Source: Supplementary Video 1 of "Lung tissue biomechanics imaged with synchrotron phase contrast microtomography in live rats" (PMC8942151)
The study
The authors develop 4D (3D + time) X-ray CT to measure how the small airspaces and blood vessels deform in healthy, anaesthetised, mechanically ventilated rats, with breaths triggered by the heartbeat.

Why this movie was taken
It shows the lung in cross-section in vivo through the respiratory cycle. Greyscale is the phase-contrast CT image. The colour bar is local volume change relative to the start of the breath, Δv(t)/v(t=0), from -2 (blue) through 0 (green) to 2 (red); the overlay is absent in the first frame. The text calls Video 1 the structural animation and Video 2 the airspace strain map; this file carries a strain colour bar, so the numbering is unsure, and the overlay is probably airspace strain. Voxel size 6 µm, reconstructed field about 15.4 mm wide; 78 time points 10 ms apart cover one breath of about 760 ms. No clock or scale bar; playback speed and any repeats are not stated.

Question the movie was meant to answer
How does the lung tissue move and deform locally during a breath, and how is this distributed across the section?

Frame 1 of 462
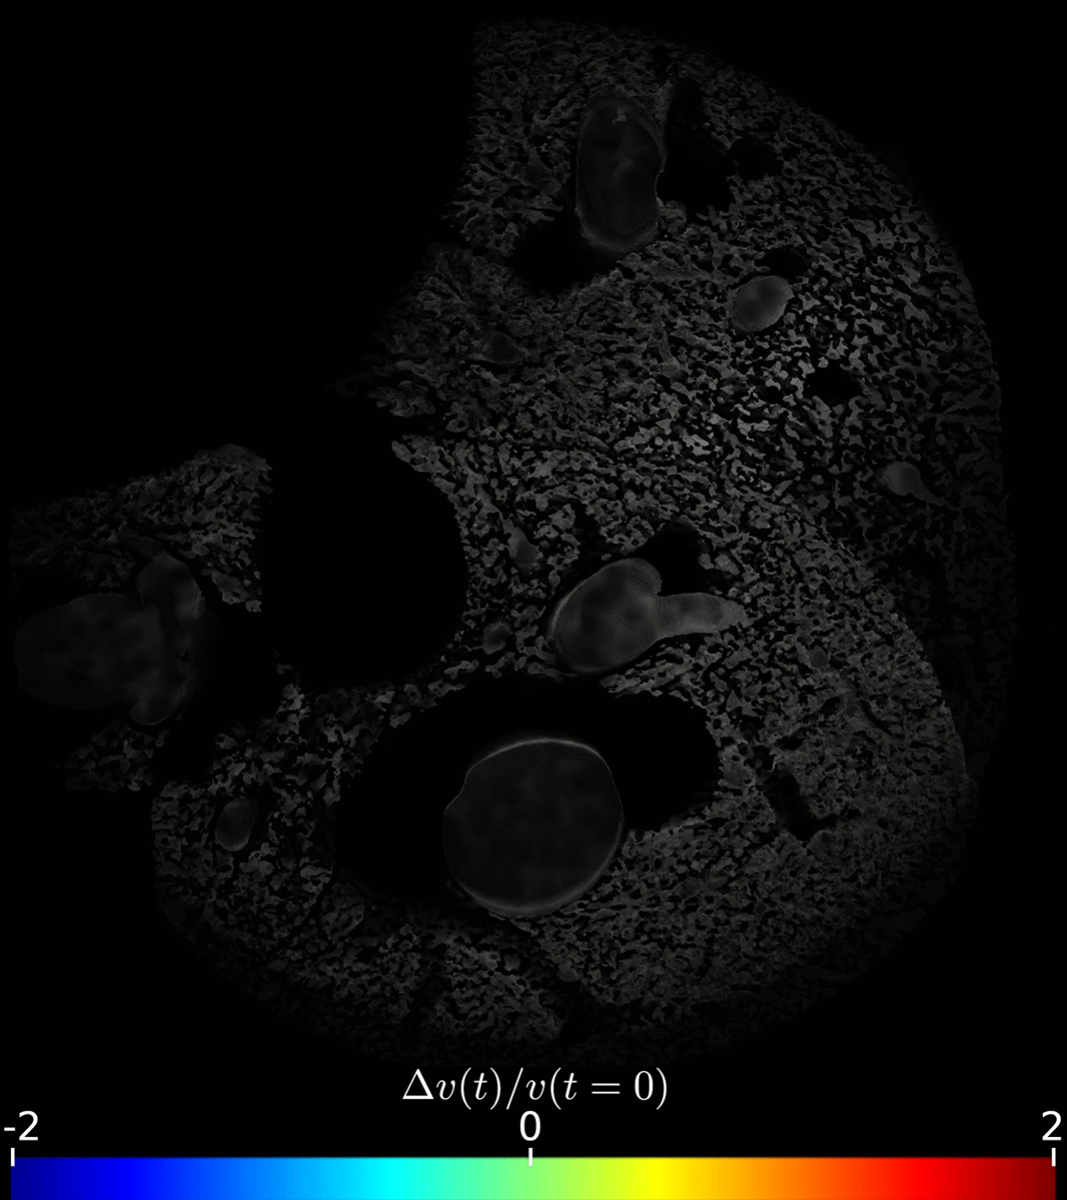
This is the lung of a living, ventilated rat in cross-section, rendered to show its air: the fine mesh is alveoli and ducts, and the smooth rounded bodies are airway lumens, the largest about 2.4 mm across. The paper's matching greyscale scan shows this, because those bodies are as dark as air there, while the empty spaces beside them are bright like soft tissue. The large space wrapped around the largest bronchus is therefore a pulmonary blood vessel, and the wide space along the inner margin is the heart, with a round blood-filled chamber or great vessel between the main lung and a small separate lobe. A fissure divides the main lung into a heart-side lobe and a lobe around the largest bronchus. The border facing the ribs is pleural; other curved edges partly mark the limit of the scan.

In a ventilated lung, positive airway pressure drives gas down the bronchi and stretches the alveolar walls; elastin, collagen and surface tension then recoil. Because the walls are interconnected, each airspace pulls on its neighbours, while the beating heart pushes and pulls from outside.

The lung appears to be at its reference state, presumably end-expiration: no strain overlay is present, and the airspaces are already open, so inflation would start from an aerated lung. The brighter central patch may be a rendering effect.

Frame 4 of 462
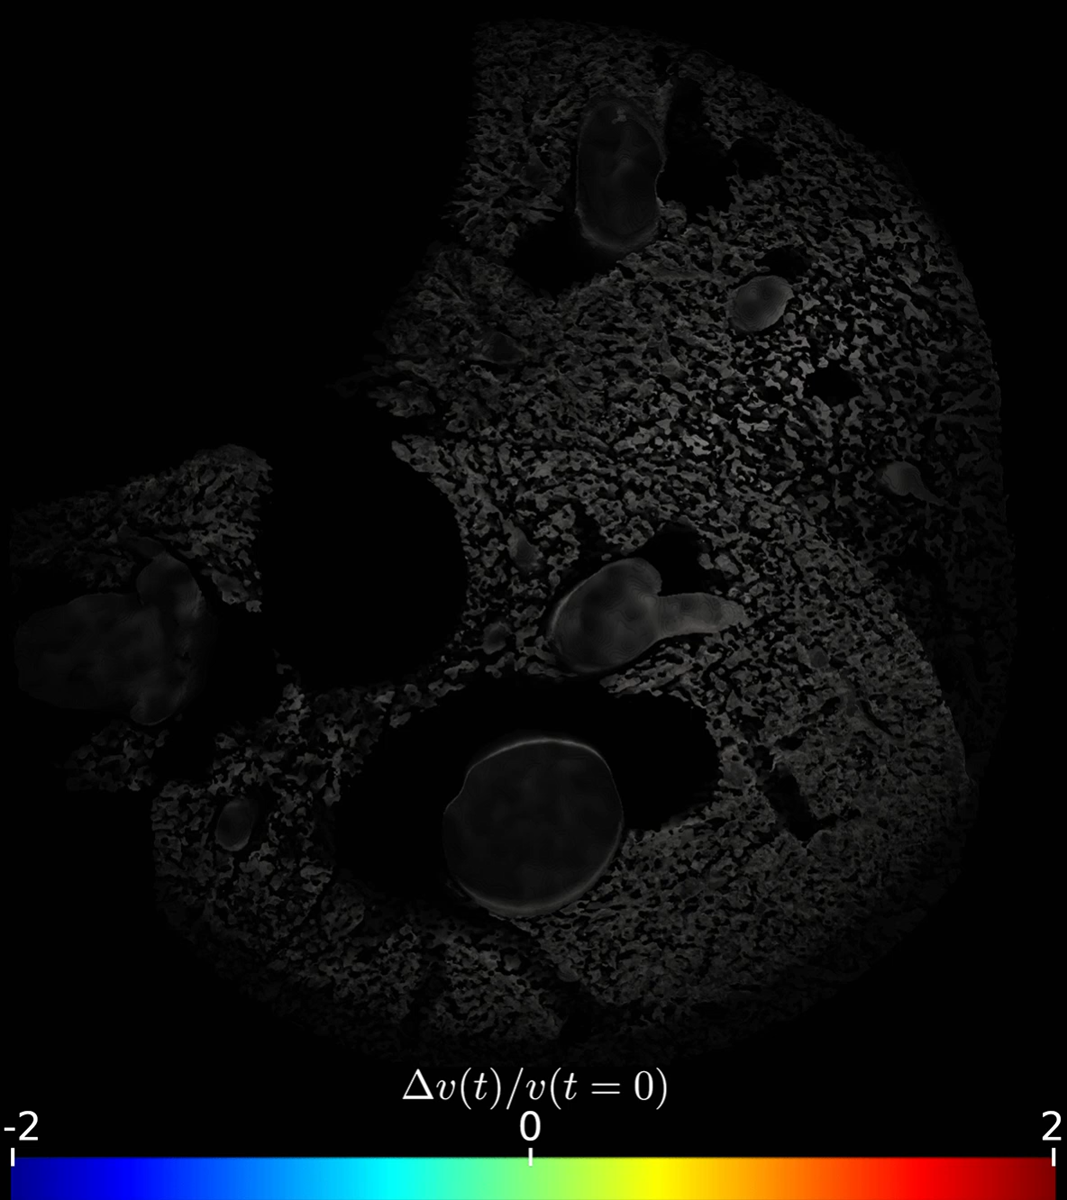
The lung is still at its starting state: the airspace mesh, the bronchial lumens with the blood vessels beside them, and the pleural border all hold their shape and position, and no strain overlay has appeared. Neither inflation nor the heart has visibly deformed this section.

This stillness probably says little about lung mechanics. If the 78 time points were spread evenly over 462 frames, each would last about six frames, so this interval may show a single 10 ms step. Even if a little time has passed, a lung at the start of a ventilator breath could look the same, because gas must first enter the airways and raise pressure before the alveolar walls stretch measurably. The frames cannot separate these two readings.

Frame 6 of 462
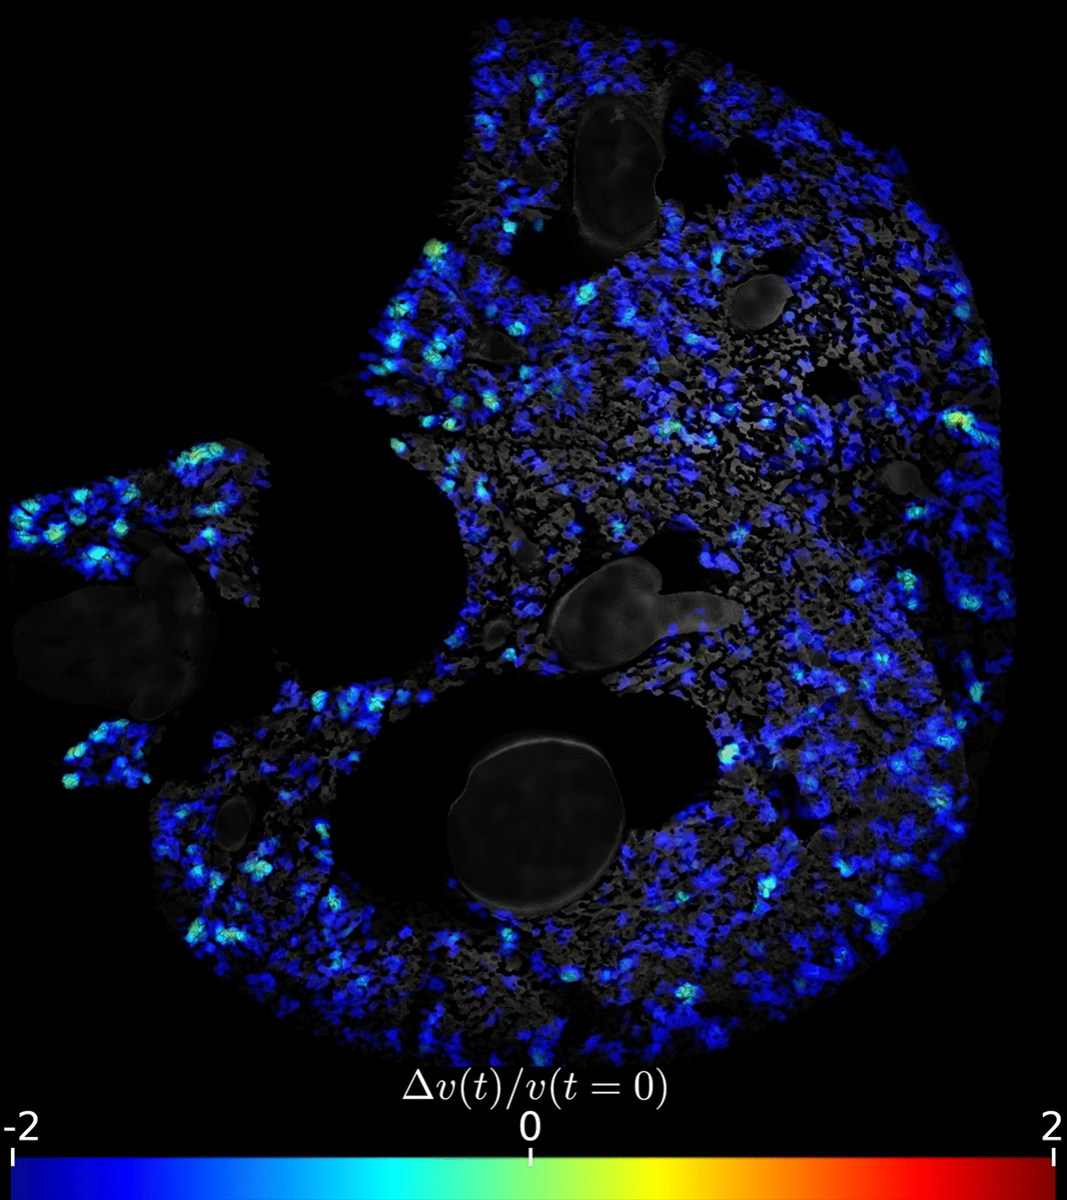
The lung has barely begun to move, yet a strain map now covers much of the parenchyma. Most bronchi and the chest-wall border hold their position within a few hundredths of a millimetre; the exception is the small separate lobe, which shifts about 0.08 mm toward the heart, probably carried by cardiac motion. The map largely spares the bronchial lumens, and blood vessels are not rendered at all, which supports reading it as strain of the small airspaces. Its arrival after a few frames fits the first 10 ms step.

About nine-tenths of the mapped airspace reads below −1, with scattered clusters nearer zero, many toward the lung's edges. Taken literally this is impossible: no airspace can lose more than its whole volume, and such collapse would visibly close the mesh. The scale may be offset, so that its low end stands for almost no strain, or the numbers may be dominated by measurement error when true strain is tiny. I would therefore not call this deflation.

The patchiness could reflect real differences between neighbouring airspaces, but noise would look similar. Persistence over later steps would help separate them.

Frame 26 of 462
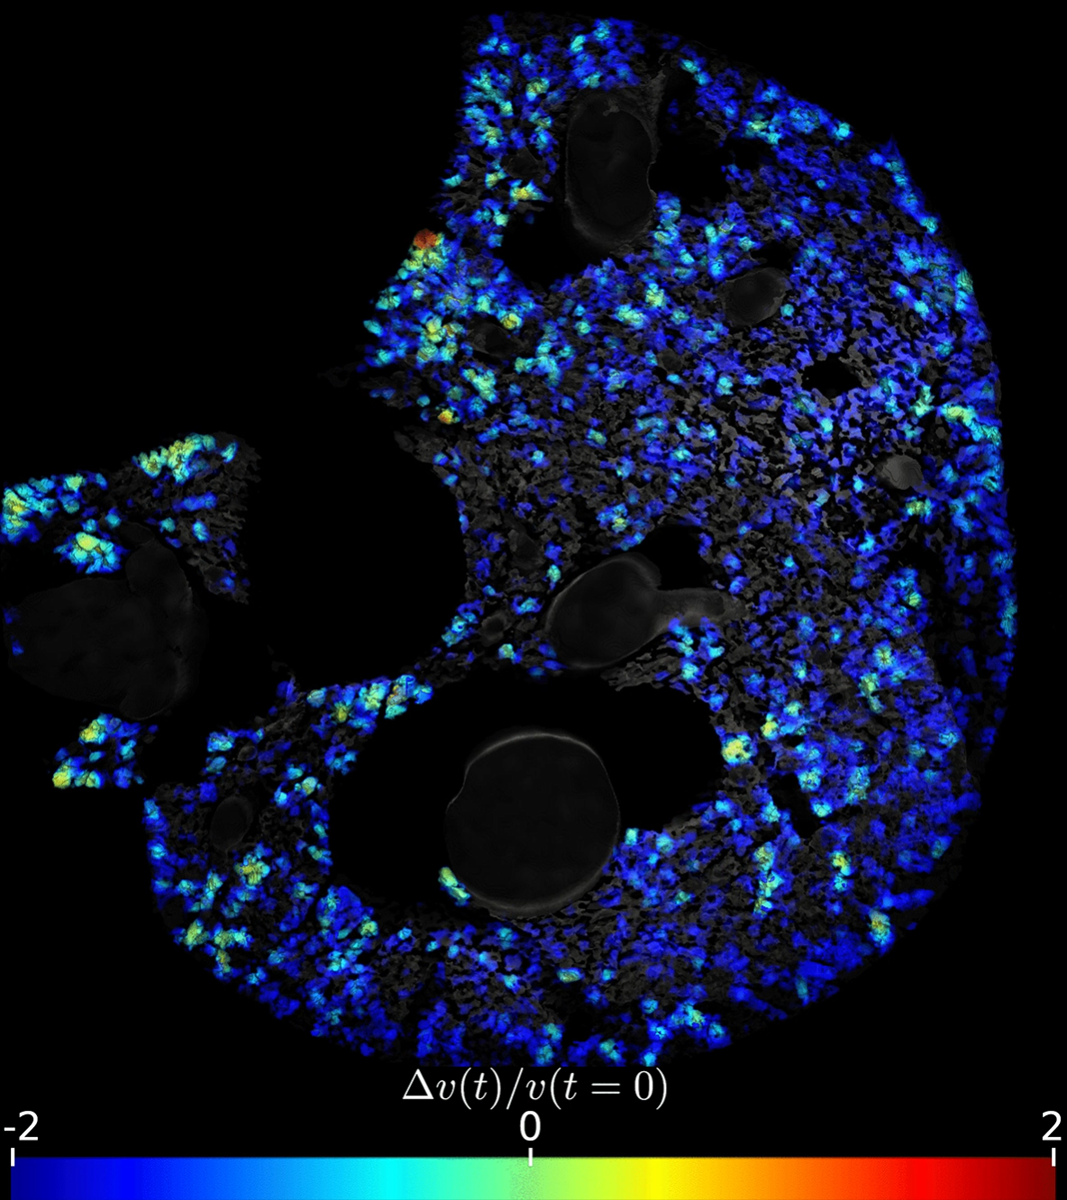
The heart is starting to contract, and the lung beside it is the first tissue to move. Over three 10 ms steps, to about 40 ms, the separate lobe and the bronchi of the heart-side lobe shift 0.1–0.2 mm toward the heart, mostly in the last step. In the matching greyscale scan the heart's profile shrinks by about 5% while the rib cage has not yet moved, so this displacement is a cardiac pull more than inflation.

Airspaces nevertheless shift together toward slightly higher strain. Clusters that already read higher, including those in the separate lobe and along the margin facing the heart, climb further, one reaching strongly positive values. This weakens the idea that the patchiness was mainly noise. Their place beside the heart suggests that the retreating heart surface stretches them, though early filling or higher compliance could also contribute, and edge-tracking errors could exaggerate the extremes. Most airspaces still read impossibly negative without visible collapse, so I trust the upward trend more than the absolute values.

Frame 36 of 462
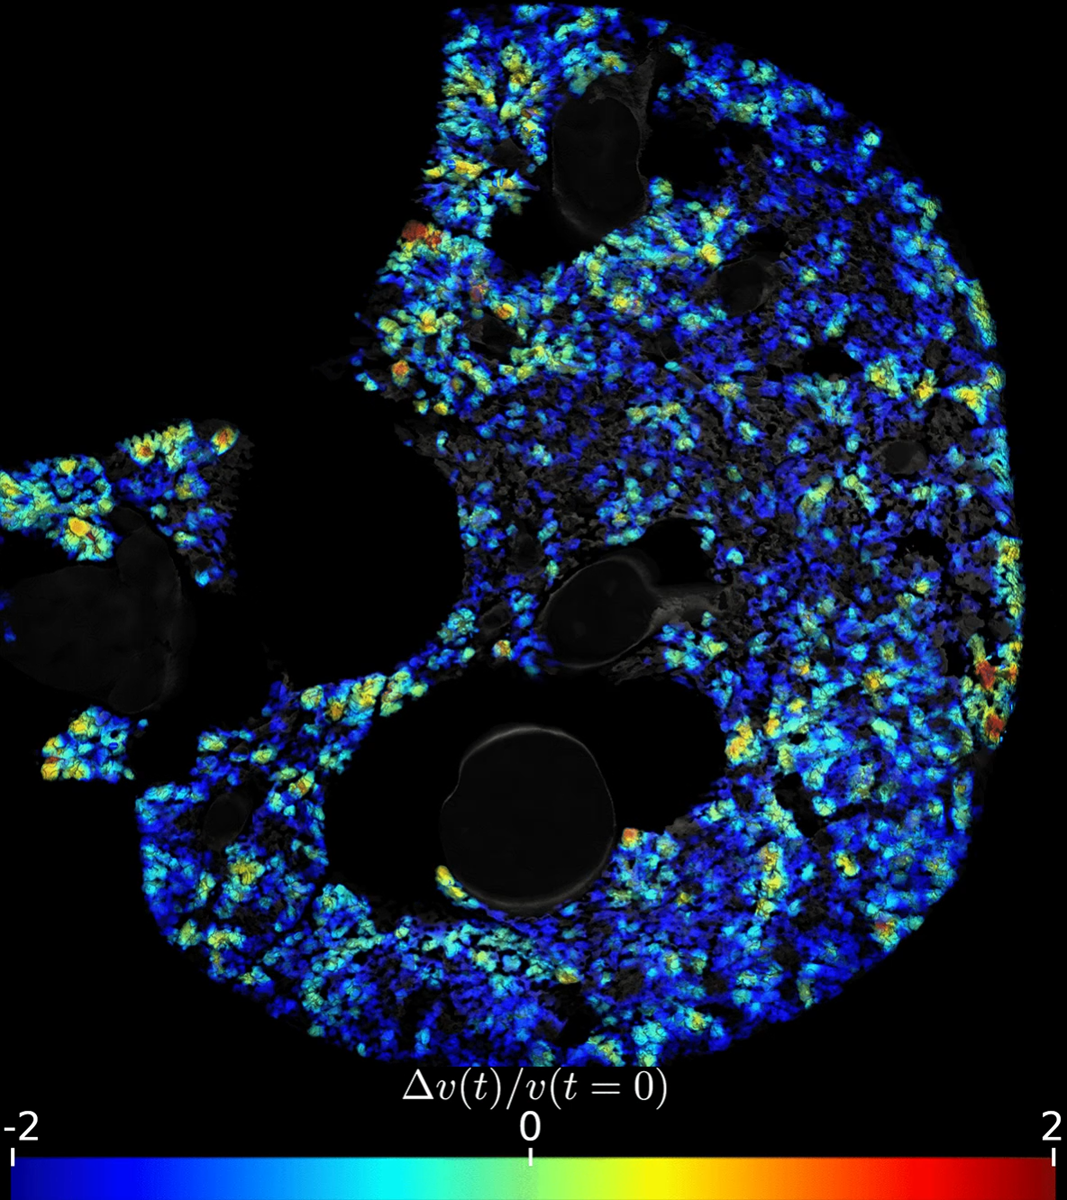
Inflation has now begun, on top of a strong cardiac pull. Over two 10 ms steps, to about 60 ms, strain rises through most of the parenchyma and the lung margins spread. The matching greyscale scan separates the causes: the rib cage has just started to lift, by only about 0.02 mm, while the heart's profile has shrunk by 13% and the heart-side bronchi move more than 0.2 mm toward it. Spreading along the inner margin is therefore mainly lung drawn into the space the contracting heart gives up. Rising airway pressure probably drives the rest.

Expansion is uneven. Clusters already ahead, such as those beside the blood vessel around the largest bronchus, keep climbing, and strongly positive patches now also appear beneath the outer pleura, while much of the central parenchyma lags. The largest bronchus keeps almost the same calibre, as expected if the alveolar mesh is far more compliant than the airway wall.

The section widens by only a few percent, so the extreme values cannot represent the whole lung. Tissue sliding through the imaging plane may also alter which airspaces are seen.

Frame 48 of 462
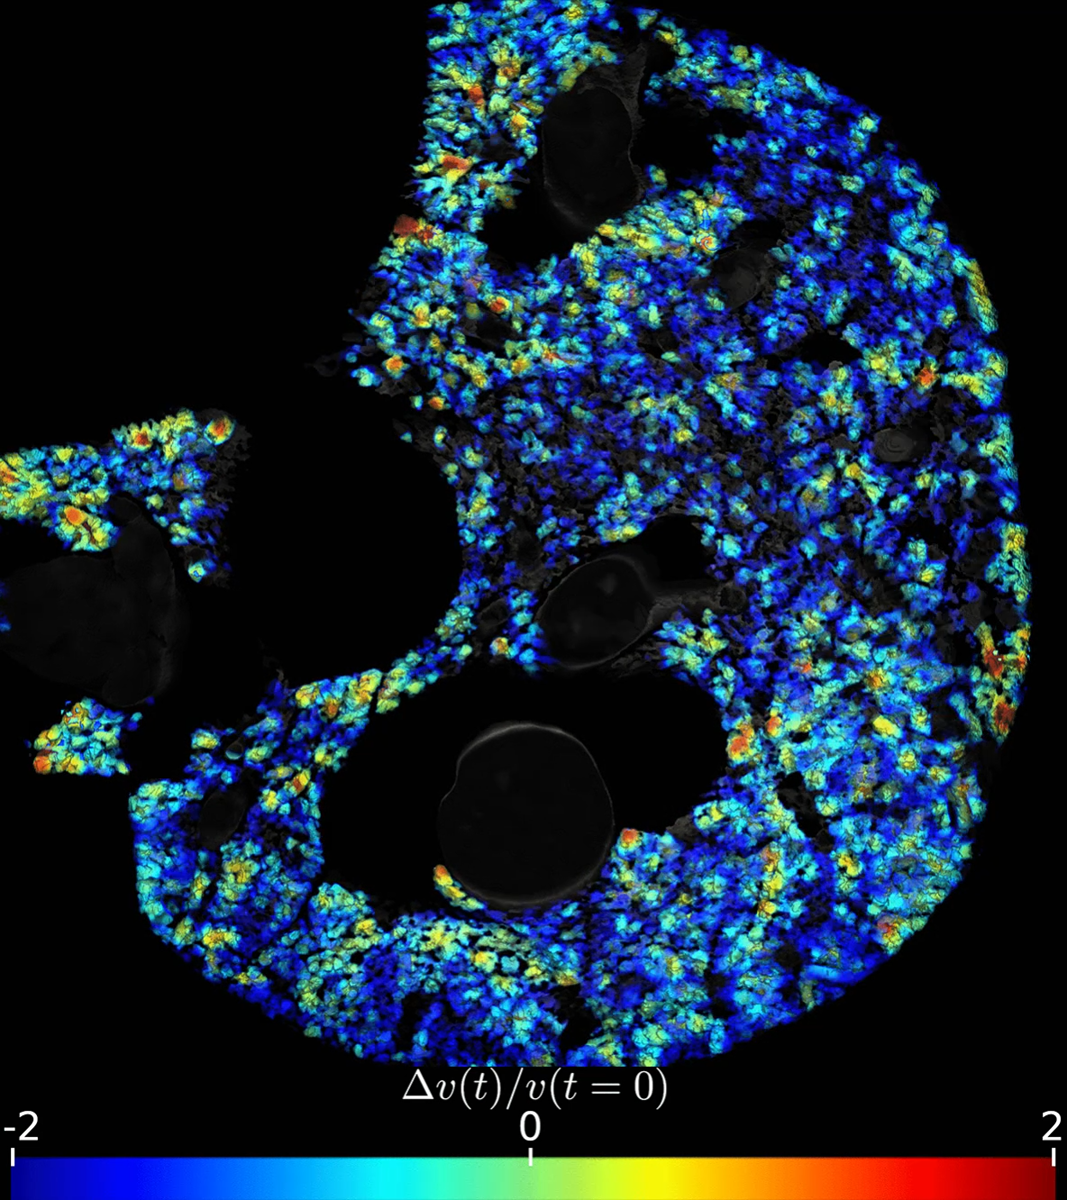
The lung keeps inflating over two more 10 ms steps, to about 80 ms, and the lagging central parenchyma joins in. Many of its airspaces that carried no strain value now take low ones, while clusters already ahead, such as those beside the heart-side bronchus and beneath the pleura, climb further. Regional differences therefore remain while the whole mesh stretches.

The heart-side bronchi move further toward the heart and away from the nearly stationary largest bronchus, so the tissue between them is being pulled apart along that axis. The matching greyscale scan shows why: the heart's profile goes on shrinking, to about 80% of its start, while the rib cage lifts only slightly. The largest bronchus widens by about 2% in area, so most of the expansion lies in the parenchyma. Airway pressure and cardiac contraction are thus stretching the lung together.

Airspaces tend to enter the map from its lowest values as they expand, so unmapped tissue may simply lie below the displayed range. The scale could be offset, which would let small positive strains read as negative; this is a guess.

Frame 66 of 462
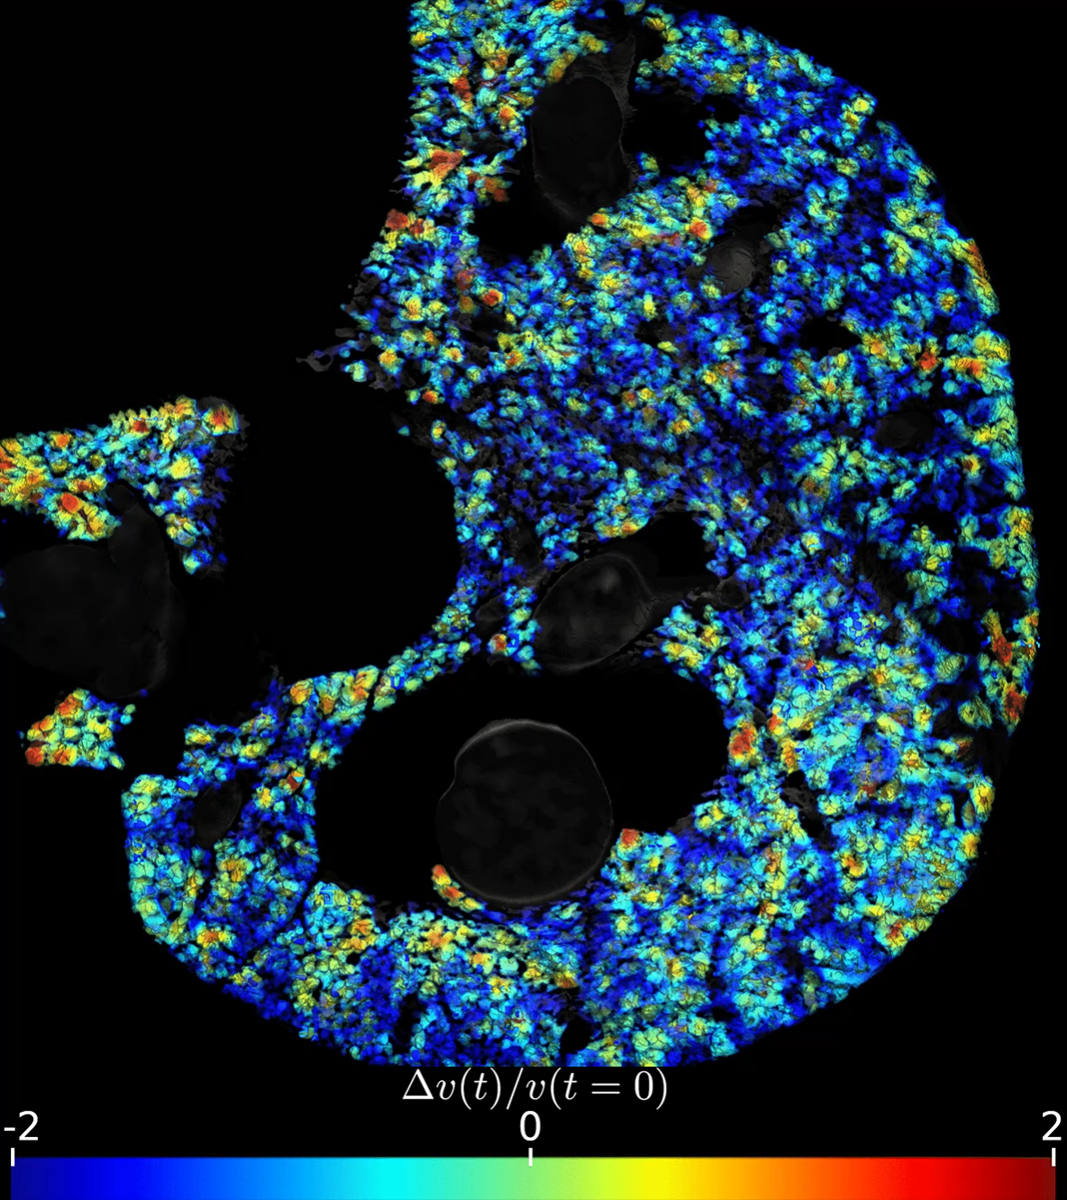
The lung continues to inflate over three more 10 ms steps, to about 110 ms, with no sign yet of slowing, and the heart is still contracting beside it. Strain climbs steadily, and established clusters mostly intensify and spread into adjoining airspaces, notably beneath the pleura and beside the heart-side bronchus. Neighbouring airspaces that share a small airway could fill and stretch together, which would explain clusters several airspaces wide, but the section does not show those connections.

The central parenchyma also rises, yet many of its airspaces stay low beside strongly expanding ones. Delayed filling or stiffer local support could each do this; a lag should close later in the breath, whereas stiffness should persist.

A tissue spur lengthens from the inner margin into the space beside it, and the heart-side bronchi travel with it, while the largest bronchus moves little and keeps its calibre. The matching greyscale scan shows the heart's profile down to about 73% there, so the spur is lung drawn in where heart has withdrawn. A smaller bronchus in that lobe changes profile, and the side branch of the airway beside the largest bronchus has left the section, so tissue is also sliding through the plane.

